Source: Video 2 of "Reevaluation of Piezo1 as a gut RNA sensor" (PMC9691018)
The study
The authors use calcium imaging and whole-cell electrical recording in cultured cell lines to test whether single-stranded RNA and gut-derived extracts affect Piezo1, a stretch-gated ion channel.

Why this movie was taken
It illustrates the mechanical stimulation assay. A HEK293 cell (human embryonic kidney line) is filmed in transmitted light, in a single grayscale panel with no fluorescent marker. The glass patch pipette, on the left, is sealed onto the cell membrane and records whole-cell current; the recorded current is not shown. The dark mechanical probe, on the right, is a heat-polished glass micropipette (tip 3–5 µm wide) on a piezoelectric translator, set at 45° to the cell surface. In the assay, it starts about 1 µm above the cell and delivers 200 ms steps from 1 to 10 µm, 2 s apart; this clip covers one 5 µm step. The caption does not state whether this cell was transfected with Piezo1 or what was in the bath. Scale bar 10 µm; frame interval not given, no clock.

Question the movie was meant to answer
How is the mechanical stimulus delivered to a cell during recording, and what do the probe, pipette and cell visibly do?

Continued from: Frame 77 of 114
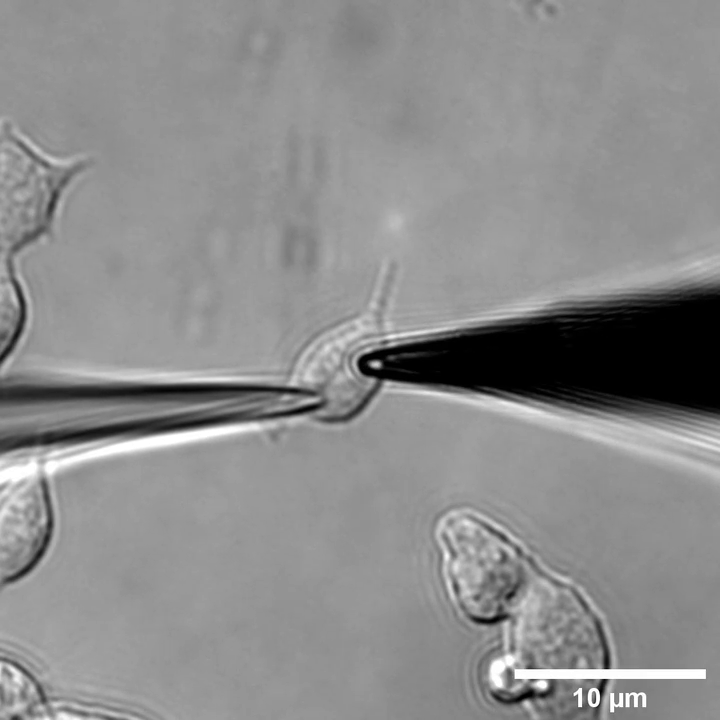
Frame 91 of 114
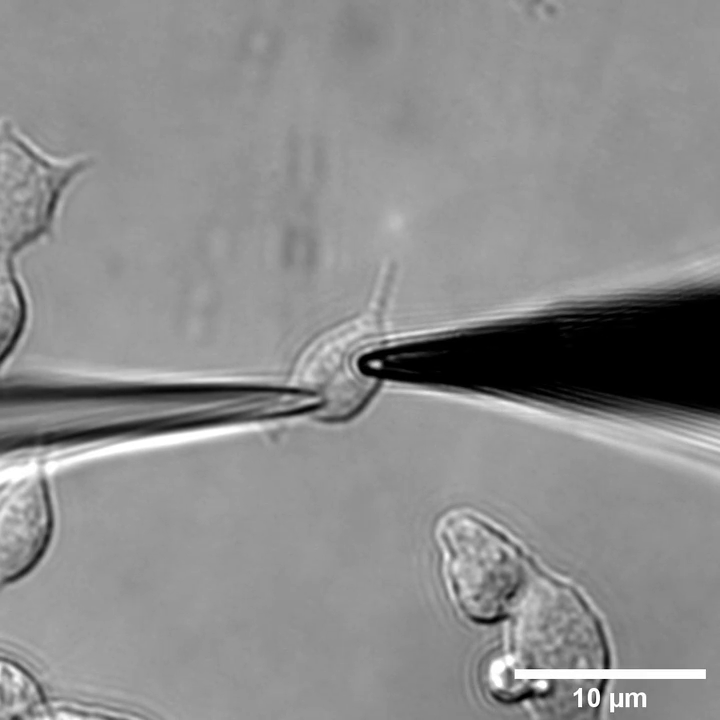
The cell has almost finished its slow recovery. Over this stretch its far margin creeps in by a further 0.01 µm or less by the bar, leaving about 0.03 µm of outward displacement, while the lower margin and the base of the process have returned to rest. The probe stays withdrawn, and the pipette contact and neighbouring cells do not visibly move.

If the hold lasted 200 ms, about one second has now passed since withdrawal, roughly half of the 2 s between steps in the full assay. A large membrane tear would probably have begun to show as swelling or spreading loss of granular contrast, so the push was probably absorbed without gross rupture. Cells in general hold spare membrane in folds and small protrusions, which can supply area during a brief local indentation or a bulging margin, though tension can still rise. A small, quickly resealed wound, a slow bleb or a shallow dent beneath the glass would escape this view, and a small leak would be judged from the current.

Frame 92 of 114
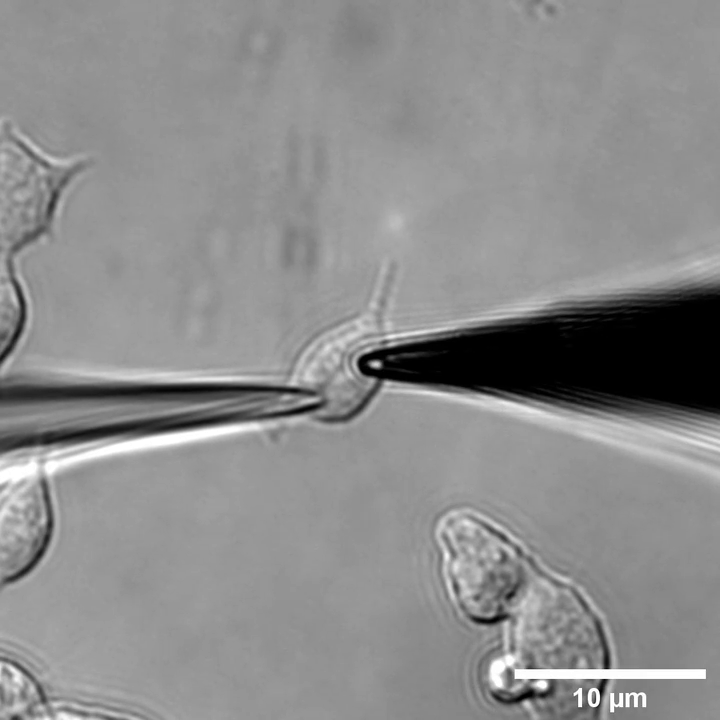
The cell did not visibly change over this single frame: it stays at rest after the step, with its outline, granular cytoplasm, thin process and pipette contact all holding and the probe still withdrawn. The neighbouring cells are equally still, including the one lying along the pipette shaft.

The membrane where the cell meets the pipette shows no new bulge or neck, so the glass is not visibly pulling on it. This matters because suction or drag at the seal could strain the membrane locally and, in principle, open Piezo1 without any probe movement. Any such strain is therefore probably small and steady, although the patch of membrane inside the pipette tip cannot be resolved here. One frame, perhaps 30 ms if the hold lasted 200 ms, adds almost nothing about slower damage or about channel recovery, which only the current could show.

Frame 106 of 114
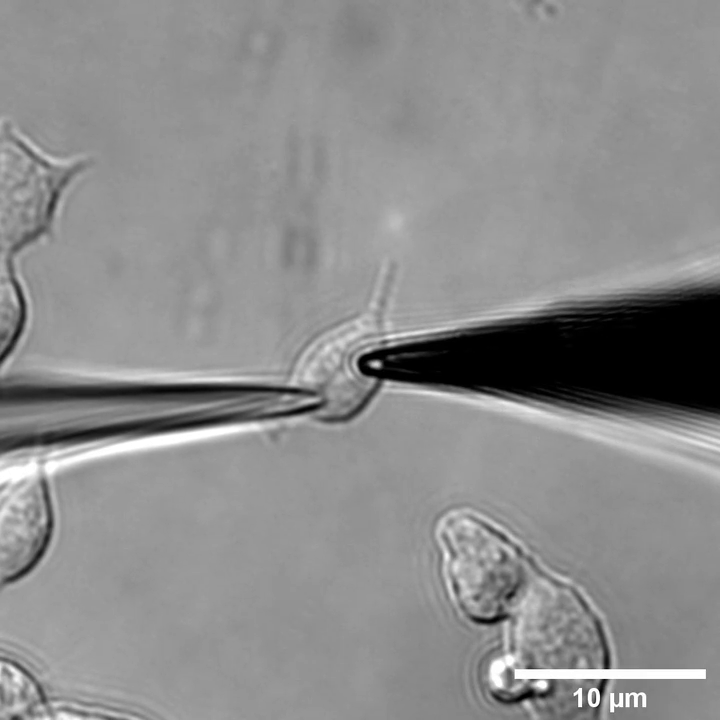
The cell is close to rest, and its recovery has levelled off. Its far margin has barely moved over this stretch and still sits about 0.03 µm outward of its place before the step by the bar, some 15% of the peak bulge, while the other visible margins are back. The probe stays withdrawn, and the neighbouring cells do not move. If the hold lasted 200 ms, about 1.5 s has now passed since withdrawal, most of the 2 s between steps.

The push therefore leaves at most a very small lasting change in visible shape, perhaps cortical actin that has rearranged or a tail of recovery too slow to follow; slight drift of the pipette could contribute. The assay relies on near-complete recovery, because each deeper step should start from a similar membrane and cortex if a larger current is to be credited to larger indentation. Unseen carry-over is still possible: cortical actin under the tip may be softened, and any inactivated Piezo1 may be only partly recovered. Blebs and contraction that take many seconds would also fall outside this short record.

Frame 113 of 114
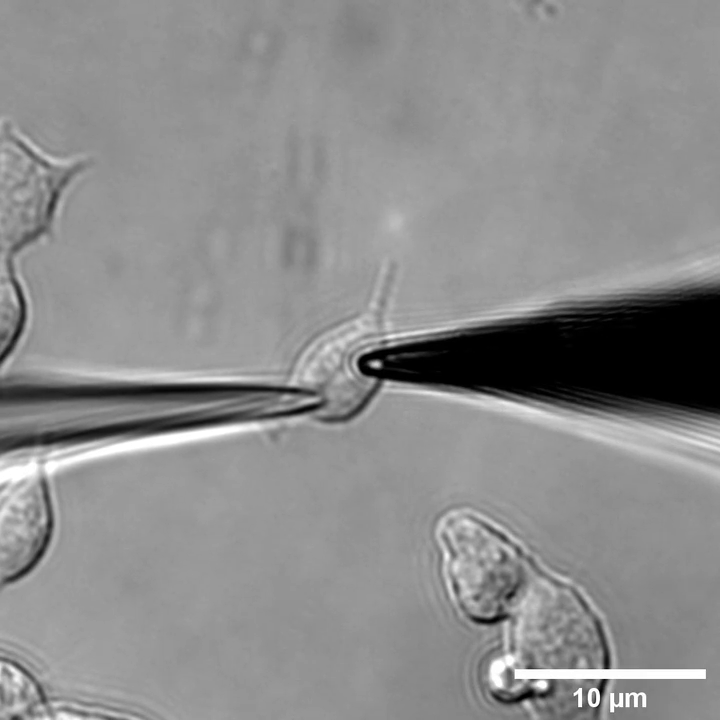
The cell ends the record close to rest, with no delayed swelling, blebbing or retraction. Its far margin remains about 0.03 µm outward of where it began by the bar, unchanged over this last stretch, while its process, lower margin and pipette contact are back in place, the probe stays withdrawn, and the neighbouring cells are still. If the hold lasted 200 ms, about 1.8 s has passed since withdrawal, close to when the next step would be due in the full assay.

Overall, the stimulus was a brief push that deformed the cell and was almost fully reversible. The cell bulged on its free sides while the probe was in, sprang back by more than half at the far margin as it left, and regained most of the rest over several tenths of a second. The far-side bulge shows that force reached the cell, even though the measured sideways travel of about 0.6 µm is well below what a 5 µm step at 45° should give. The bar may understate distances, or the geometry may differ, so the depth of indentation is unknown. Membrane tension and any Piezo1 opening would have to be judged from the current.

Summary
A HEK293 cell is held between a patch pipette, which can collect current from its whole membrane, and a glass probe that pushes from above. In other work, such pushing strains the membrane and cortex, and the added tension opens Piezo1 cation channels, which then inactivate within about 2–30 ms (PMC11734767). Through frame 52 the cell sits at rest. At frame 53 the probe tip jumps inward and the cell gives way at once. By frame 55 its far margin bulges outward by about 0.2 µm by the scale bar, a third of the tip's travel, and its other free margins spread slightly. The bulge is steady through frame 58. The probe is caught withdrawing at frame 59 and is back by frame 61, when about 40% of the far-side bulge remains. If the hold was the stated 200 ms, frames are about 30 ms apart, and most of that remainder is lost within about half a second. By frame 113, about 1.8 s after withdrawal, some 0.03 µm is left, with no swelling, blebbing or retraction. Indentation depth, membrane tension and channel opening are not directly visible.

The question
The movie answers this largely. It shows how the stimulus is delivered: the probe waits over the cell opposite the pipette (frames 1–52), advances within one exposure, holds (53–58) and returns (59–61). The pipette keeps its place on the flank throughout. The cell is visibly deformed: it bulges away from the probe, the base of its process is tugged, and it then recovers in a fast and a slow phase, while neighbouring cells stay still. The movie does not show how deeply the cell was indented, because the view is from above and the glass hides the contact. The sideways travel, about 0.6 µm by the bar, is well below the roughly 3.5 µm expected. Seal quality and Piezo1 activity need the current trace.

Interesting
1. The deformation reaches the opposite side of the cell, and even the margin beside the probe moves outward against the push. The cell is therefore squeezed rather than slid, so strain, and any channel opening, may not be confined to the tip. The movement is clear; the tension it implies is a guess. Side-view imaging of labelled membrane with a tension probe and simultaneous current would test it.

2. Recovery is fast, then slow, with a small remainder after 1.8 s. Passive flow of cytoplasm, cortical actin rearrangement or active contraction could each explain the slow part. If recovery is incomplete when the next step arrives, deeper steps may begin from a slightly altered cell. Repeating the step with actin or myosin inhibited, and at different intervals, would separate these.

3. The cell (5–6 µm) and probe tip (under 2 µm) look too small by the bar. If the bar understates size about twofold, the sideways travel would still be only about 1.2 µm, so the cell may receive less strain than the nominal step suggests. I am fairly sure of the mismatch, but not its source. A stage micrometer and bead-tracked probe motion in three dimensions would test it.

4. The thin process moves at its base but hardly farther out, as if anchored to the dish. It could be a retraction fibre that helps hold the cell, and its membrane might buffer tension. That role is speculative. Adhesion labels, and comparing currents before and after cutting it, would test it.

